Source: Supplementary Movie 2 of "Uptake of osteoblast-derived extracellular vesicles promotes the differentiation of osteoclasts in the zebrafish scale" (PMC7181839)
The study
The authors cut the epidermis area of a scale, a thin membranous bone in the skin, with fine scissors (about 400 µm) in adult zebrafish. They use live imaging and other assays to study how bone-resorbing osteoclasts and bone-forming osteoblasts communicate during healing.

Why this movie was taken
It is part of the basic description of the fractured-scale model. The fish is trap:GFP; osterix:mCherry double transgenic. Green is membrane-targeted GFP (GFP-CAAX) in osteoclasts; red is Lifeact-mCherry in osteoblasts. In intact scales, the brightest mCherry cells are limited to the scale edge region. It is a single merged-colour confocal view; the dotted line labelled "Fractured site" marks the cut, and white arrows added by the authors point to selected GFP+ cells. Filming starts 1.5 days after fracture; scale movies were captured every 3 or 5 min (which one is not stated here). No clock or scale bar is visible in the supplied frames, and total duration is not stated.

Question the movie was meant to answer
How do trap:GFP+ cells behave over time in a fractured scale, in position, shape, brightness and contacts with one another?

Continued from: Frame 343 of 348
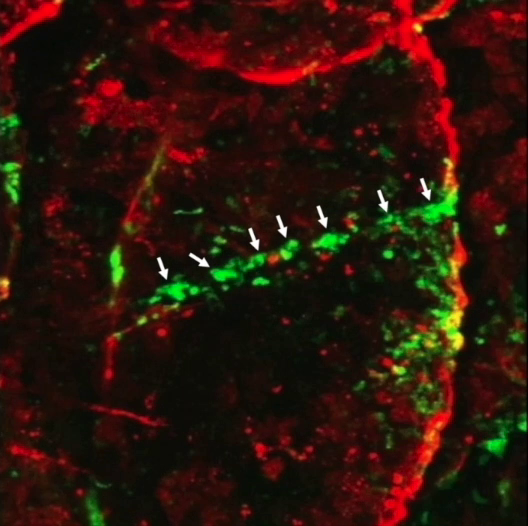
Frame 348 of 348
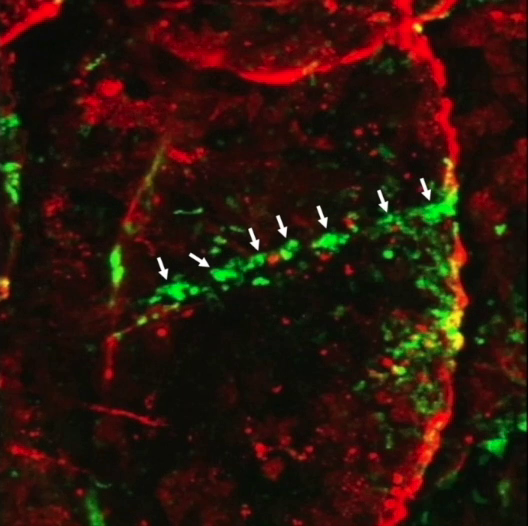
The trap:GFP+ cells and osteoblasts do not change over this last interval. The broad mid-cut body with its beaded process, the spindle that took in the lower rim cell, the waisted pair beside the mCherry+ body and the compact oval cell below the inner group all keep their outlines and contacts. These frames hold the final captured time point, so the latest unions remain tested by only one further step of remodelling.

Over the whole movie, trap:GFP+ cells crawled, probed and gathered toward a line along the cut. The share of nearby GFP signal lying on that line rose from about 0.2 to 0.35, and the bright pieces there fell from about six to three as the largest grew. That fits stepwise osteoclast fusion, but several apparent unions came apart, so adhesion must account for some of them; a nuclear or cytoplasm-mixing label would be needed to tell. One trap:GFP+ cell also came to share mCherry signal with an osteoblast-lineage body, and may have taken some up. Osteoblasts formed no band across the cut during filming.

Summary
Scale bone is kept in shape by osteoclasts that dissolve it and osteoblasts that build it. Precursors elsewhere form large osteoclasts by migrating, adhering and fusing [PMC7589811]. Filming began 1.5 days after fracture. The 348 frames hold only 57 distinct time points, about six frames each, so at 3 or 5 min per capture they cover roughly 3 or 5 h, if no captures were left out.

At frame 1, small trap:GFP+ cells already lined the cut, loosely clumped. By frame 121 they had formed local groups, and cells kept probing, rounding and spreading. The inner group became a lobed mass that repeatedly notched and rejoined. From about frame 289 the cells lay in a broken chain along the cut, and by frames 341–348 they occupied fewer, broader bodies.

Most movement was short-range, and damaged bone edges probably guided it. mCherry+ bodies stayed beside the chain, and one came to share signal with a trap:GFP+ cell, but no osteoblast band crossed the cut. Resorption was not measured.

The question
The movie answers this partly. Position is clear: the share of nearby GFP signal lying on the final chain line rises from about 0.2 (frame 10) to 0.35 (frame 343), and bright pieces on it fall from about six to three. The authors' arrows fall less evenly, from 16 at frame 10 to 13, back to 15 at 121, then 11 at 319 and 7 at 348. Shape is dynamic, cycling between compact, spread and branched.

Stepwise fusion is the likely reading, but not proven. The pair above the inner group separated by frame 61, the pair beside the mCherry+ body came apart by 103, and the mid-cut body became lobed again. The last mid-cut union survived only one further captured step. Brightness changes little: the brightest GFP in the mid-cut region is under 10% higher at the end than at frame 10, and dips between, so rising trap expression is not shown.

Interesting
First, a trap:GFP+ lobe gained mCherry signal beside an mCherry+ body around frames 235–247 and kept it, while that body gained GFP. Farther out, a similar overlap (frames 175–247) ended when the spindle cell pulled clear. trap:GFP+ osteoclasts are reported to take up osteoblast-derived vesicles [PMC10879286], so uptake is plausible at mid-cut. I am confident of the overlap, not of uptake, because the cell never carried the signal away. Single-plane sections would test it.

Second, one unmarked trap:GFP+ cell below the inner group repeatedly came close but never clearly joined (frames 121, 247, 331–348). In human cultures most fusions pair a mobile with an immobile cell [PMC7589811], so motility alone does not explain its failure here. It may lack fusion competence or lie at another depth. Depth-resolved imaging with a nuclear marker would help.

Third, beaded trap:GFP signal built up along the oblique mCherry+ strand beyond the inner end of the cut. The innermost clump first touched it at about frame 37, and overlap grew most from frame 211 on while the strand itself thinned. Osteoclasts may be spreading along, or remodelling, an osteoblast-lined edge. I am unsure, because focus and mCherry brightness also drifted. Z-stack tracking and local osteoblast ablation would test it.

